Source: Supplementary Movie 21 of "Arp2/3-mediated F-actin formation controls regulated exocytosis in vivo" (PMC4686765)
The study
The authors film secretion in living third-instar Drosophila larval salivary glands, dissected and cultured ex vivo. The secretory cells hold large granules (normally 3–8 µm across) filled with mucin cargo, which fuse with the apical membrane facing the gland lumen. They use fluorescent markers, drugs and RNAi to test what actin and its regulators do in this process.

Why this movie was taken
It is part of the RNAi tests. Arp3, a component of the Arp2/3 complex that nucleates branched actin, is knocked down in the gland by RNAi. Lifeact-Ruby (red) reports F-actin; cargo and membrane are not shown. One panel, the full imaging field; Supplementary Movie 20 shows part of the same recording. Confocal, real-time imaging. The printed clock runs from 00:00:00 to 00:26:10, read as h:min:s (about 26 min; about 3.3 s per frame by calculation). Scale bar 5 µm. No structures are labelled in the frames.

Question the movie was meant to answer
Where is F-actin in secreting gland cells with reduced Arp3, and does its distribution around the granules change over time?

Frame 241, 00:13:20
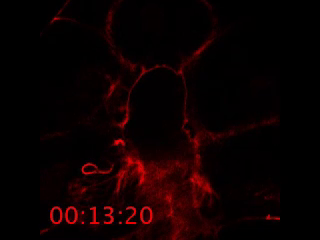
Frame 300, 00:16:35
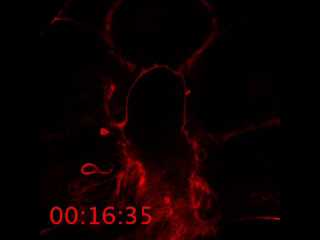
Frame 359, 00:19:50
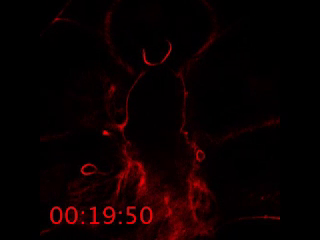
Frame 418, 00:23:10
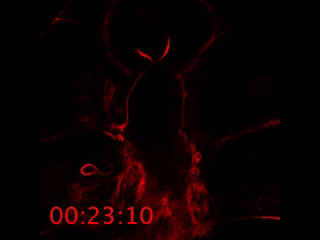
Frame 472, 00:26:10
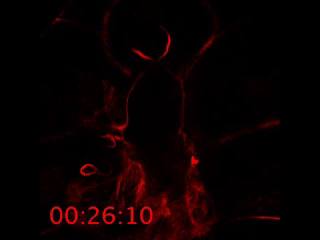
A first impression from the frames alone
The second ring's coat is lost on the cytoplasmic side while actin condenses into a heart-shaped body at its lumen-side base. Seen: the ring has contracted to about 4–5 µm, its outer rim fades around an open hollow, and an intense two-lobed body forms at the lumen side and stays to 26:10. Inference: actin may be cleared from one pole and assembled at the pore, or the membrane may be crumpling into the apical surface from one side. Either would be a polarised exit and not the even squeezing expected of a complete contractile coat.

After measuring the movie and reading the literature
Granule actin shell fades outside, gathers at wall
In a fly gland cell short of Arp3, one small secretory granule loses its actin shell on the side facing the cell while bright actin gathers at the cell's inner surface; one of five granules followed in a normal gland also faded on that side first, so the one-sidedness is not special to Arp3 loss.

The tests that would settle the cause could not be run: the movie has no membrane, cargo or pore marker, no depth stack and no matched control. What follows is one ring in one gland.

Secretory granules of the fly salivary gland normally fuse with the apical surface, gain an actin coat, shrink and disappear. The paper says that with Arp3 knocked down they swell and fail to integrate. This small granule instead contracts. By frame 391 its rim is nearly even (outer 177, lumen side 192). Over three minutes the outer rim falls to 25 while the lumen side holds at 128 and the hollow stays open. A patch at the wall gains about two thirds while the total falls about 11%. Stationary landmarks neither dim nor move. Two details need correcting: the heart shape is below the stored colour resolution, and the body lies about 4 µm from the ring's centre, downward along the wall as well as lumenward.

Is the one-sidedness special? Of five rings followed in control Movie 3, one fades outside first around an open hollow (outer 180 to 60, lumen side 193 to 148). The other four do not clearly do so: two are brighter outside for most of the fit, one stays near even, and one is dim outside from the start. So it can happen with normal Arp3 but is not the usual course. One control ring shrinks to a compact spot at the wall, as in Fig. 1d. In the Arp3 gland both small wall-attached rings end as a wall-side body, but only this one empties outside first around a hollow; the left one fills beforehand.

Bright spells lasted at most 260 s in control, against 349, 509 and 675 s for three left-wall structures and at least 412 s here. Gain, threshold and granule size were not matched, so slower clearing is a suggestion.

My preferred reading, about 60%, is a slow end stage of ordinary exit. Out-of-plane motion remains the main rival: there is one section, the nearby wall dims, and another small ring comes and goes just below. Active assembly at a pore is possible but untested.

The source figure of this field boxes only the large top granule (Supplementary Fig. 6c, d). A later study, PMC10501449, reports that Arp3 knockdown shifts granules toward full collapse and kiss-and-run, so varied endings are known. What is left as new is narrow: an actin body that lingers at the wall after a granule contracts in an Arp3-depleted gland.

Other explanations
(1) Out-of-plane motion: ring leaves the single focal plane while a separate apical patch enters, about 22%. FOR: one section; body centroid 4.3 µm away and partly on wall; nearby wall dims 65 to 45; a second small ring just below comes and goes f404-466. AGAINST: landmarks stable, total nearly kept, lower-left rim brightens continuously from f412. (2) Active polarised process, actin removed at the far pole and newly built at the pore, about 12%. FOR: body brightens to near display limit; most control rings do not lose the outer side first. AGAINST: gathering of existing coat looks the same; no pore marker; control ring A also fades outside first. (3) Kiss-and-run or detachment with an empty granule left behind, about 6%. FOR: hollow open to about f437; Arp3 knockdown raises kiss-and-run (PMC10501449). AGAINST: ghost shrinks against the wall, no separated ring seen; membrane and cargo not imaged. (4) Bleaching, drift or saturation for the whole event: rejected. The lobed outline is probably compression blocks.

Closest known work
Nearest: PMC10501449 (opened; figures not viewed). Same gland, Lifeact-Ruby, Arp3 knockdown: wild type mostly membrane crumpling (67%); Arp3 knockdown raises full collapse (27%) and kiss-and-run (50%), including deformation and displacement from the apical membrane on contraction. Same: varied actin-coated endings after Arp3 loss. Left as new: outer-first coat loss with a lumen-side actin body lasting minutes, which the passages read do not describe. PMC4686765 (source, opened): control ring-to-spot and uneven actin after Arp3 RNAi; not this event. PMC10038153 (opened): swip-1 mutants prolong granule shrinkage (361 vs 170 s); different gene, no polarity in passages read. PMC4359923 (not opened, abstract opening): actin depolymerisation with myosin II contracts coats in lung cells.

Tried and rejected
Global bleaching, drift, saturation. Real heart shape. Outer-first fading as unique to Arp3 loss: rejected by control ring A, but also not the usual control course, 1 of 5. Movies 8 and 17 as end-stage controls: main ring still intact at the end. WASp RNAi: granules too small to halve. First crops missed the left ring and control ring, redone. Ring fit in a check drifts off C2 after about f146 and B after about f56, so later values are not used as ring measurements; the longest 'spots' there are clock text (control), or sheet and wall folds (main), and were excluded.

